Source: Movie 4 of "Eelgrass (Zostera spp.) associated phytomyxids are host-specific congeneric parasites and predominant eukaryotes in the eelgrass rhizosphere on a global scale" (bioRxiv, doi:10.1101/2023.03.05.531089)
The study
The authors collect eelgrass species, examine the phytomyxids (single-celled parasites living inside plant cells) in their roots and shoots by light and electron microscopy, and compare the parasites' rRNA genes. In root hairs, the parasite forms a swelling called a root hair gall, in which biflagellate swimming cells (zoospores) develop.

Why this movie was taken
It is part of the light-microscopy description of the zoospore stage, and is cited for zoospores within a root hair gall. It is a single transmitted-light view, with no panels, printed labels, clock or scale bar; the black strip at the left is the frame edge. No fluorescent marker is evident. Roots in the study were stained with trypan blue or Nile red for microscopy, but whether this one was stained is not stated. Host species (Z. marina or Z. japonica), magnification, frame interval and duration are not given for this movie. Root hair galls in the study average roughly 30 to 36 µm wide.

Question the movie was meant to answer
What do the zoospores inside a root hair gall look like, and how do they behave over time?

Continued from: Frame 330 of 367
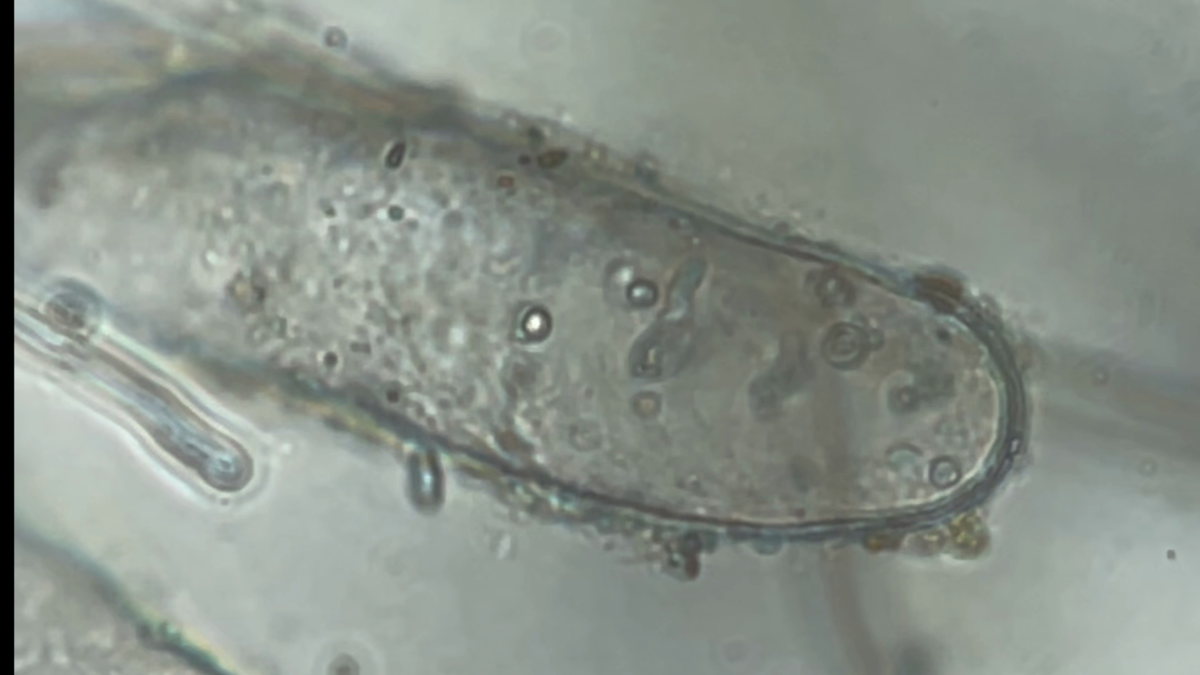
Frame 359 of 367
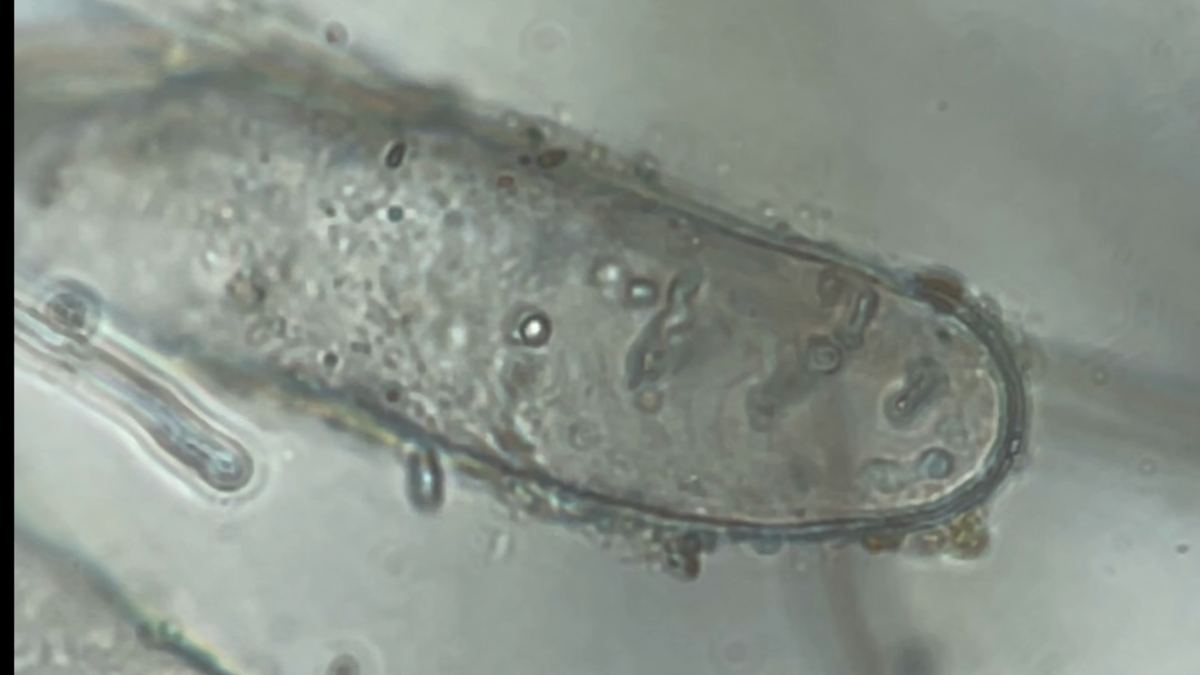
The side-wall cell brings its arm out past the former sphere and straightens, the largest rearrangement near the tip in this interval. The small bud on the sphere's tip-facing side lengthens into an arm by frame 340. A pale second limb joins it at a sharp bend and leads back toward the side wall, and by frames 351 to 354 the hook has opened into a waisted body, with one lobe at the side wall and the other beside the sphere. This continuity with the side wall favours one flexible two-lobed cell sliding past its neighbour over an outgrowth of the sphere. The sphere does tighten and shift about half its diameter away from the tip, so a contribution from it is not excluded.

By the end wall, the ring and pale crescent rejoin as a lobed outline by frame 340, weakening my reading of separation. The spindle narrows to a rear point and stays almost continuous with the long extension, modestly favouring one cell. The cell nearest the tip stretches into a tilted rod. Bordering the granular region, the pale body moves clear of the tip-side round cell, so those two had not merged for good. The small round body holds still. No flagella are resolved, and no cell leaves the gall.

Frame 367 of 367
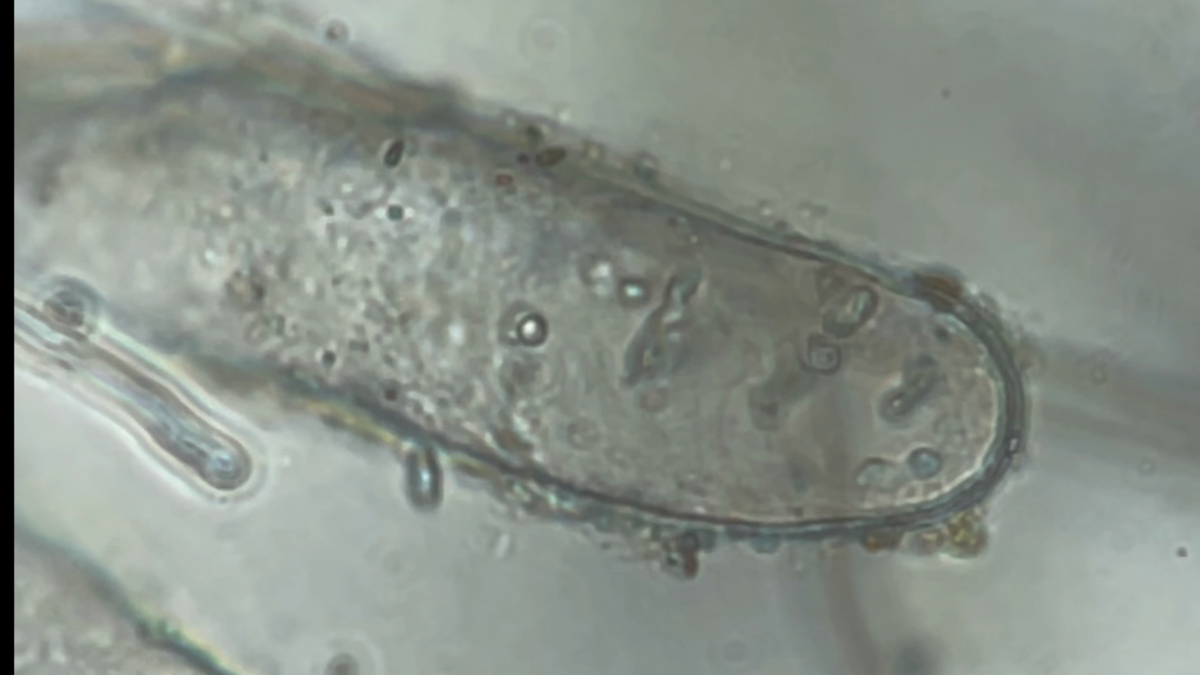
The waisted side-wall cell now rounds up beside the former sphere. Its waist fills in from about frame 362, and by frames 366 to 367 it is a broad, sharply outlined oval, while the sphere turns squarish without obviously shrinking further. Contraction of a wall-less cell would do this, with some rolling possible. The oval looks at least as large as the sphere and no neck joins them, which further weakens the idea that it grew out of the sphere.

By the end wall, the two lobes look joined until about frame 364, then part as the rear one becomes a pale arch; similar gaps have closed before. Bordering the granular region, the rear cell stays round, and the other still has a separate pale body beside it. The spindle and its extension barely change, and the small round body fades.

The movie ends with the gall closed and its cells flexing reversibly in place, amoeboid-like rather than swimming. Flagella were never resolved, so their zoospore identity rests on context.

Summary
A phytomyxid parasite occupies a swollen eelgrass root hair, whose host wall encloses its brood. About ten zoospore-like cells lie in a fairly clear lumen beside persistent granular material. They behave as flexible, probably wall-less cells, bending, stretching and rounding up, plausibly through actin-driven contraction.

Early on (frames 1–66), two-lobed and extended forms remodel mostly in place. One cell forms a waist by frame 126, fills out by 138 and is a sphere by 150 without splitting, so a waist need not mean division. The two-lobed form by the end wall repeatedly seems to part and rejoin (frames 80–95, 227–258, 330–340). In frames 317–367 an arched cell at the side wall draws in its rear lobe, slides an arm past the former sphere, straightens and rounds up beside it.

The slowest change is at the granular border. A bridged pair and a dumbbell shorten from two lobes (frame 1) to compact bodies beside a pale lobe (about 198), then to round bodies with bright centres, by frame 258 for the dumbbell and 273 for the pair. A pale partner later reappears beside the former dumbbell (301–367).

These border cells also creep a cell length or more, and a small round body shifts by about its own diameter before fading. The former sphere ends almost where it began, so one common flow does not explain these shifts. The wall stays closed in this plane, and no exit is seen. Real durations are unknown.

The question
Partly answered. The zoospore-like cells look like compact ovals, ringed spheres, spindles, hooks and dumbbells, compact ovals being roughly 5 µm long if the gall is of average width. They change shape repeatedly and reversibly while staying nearly in place, which looks amoeboid rather than like swimming. The clearest evidence is the waist-to-sphere sequence (frames 126–150), the curling cell by the end wall (146–170) and the spindle turning (294–330).

The study's text describes apparent conjugation of zoospores in this movie. The joined two-lobed forms are compatible with that, but one flexible cell or attached sisters would look alike, and complete fusion is not shown.

Flagella and beating are never resolved, so the movie does not itself establish that these are biflagellate zoospores. Cell boundaries are often uncertain through overlap and focus. Development, division and release are not shown, and speeds cannot be given without a frame interval and scale.

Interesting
1. Cells remodel without swimming. Zoospores may have an amoeboid phase before release, or may be confined, immature or stressed by mounting. In another movie of the study, a free zoospore shows its long flagellum plainly in a haloed, phase-contrast-like view, so flagella could be missed here for lack of contrast. I am fairly sure of the deformation, unsure of its cause. High-speed phase or DIC imaging, tubulin and actin labelling, and an actin inhibitor such as latrunculin would test this.

2. The two joined forms at the granular border each become a single round outline. Conjugating cells closing up, or one two-lobed cell contracting, would both do this; encystment or decline are further alternatives. The partner that reappears beside one of them argues against completed fusion there. Whether a relative, *Plasmodiophora*, reproduces sexually is still poorly understood (PMC13588595), so the answer would matter. Confidence is low. Nuclear and membrane labelling through the rounding would count nuclei and show whether two membranes become one.

3. Few cells occupy a large, clear lumen, whereas another gall filmed in the study is packed with oval cells that change places within tens of frames. Most zoospores here may already have left, or the brood may be small or out of focus. The sparseness in this plane is clear; prior release is a guess. Confocal stacks with nuclear and wall stains could count cells and look for exit pores, and time-lapse from the plasmodial stage could record any release.

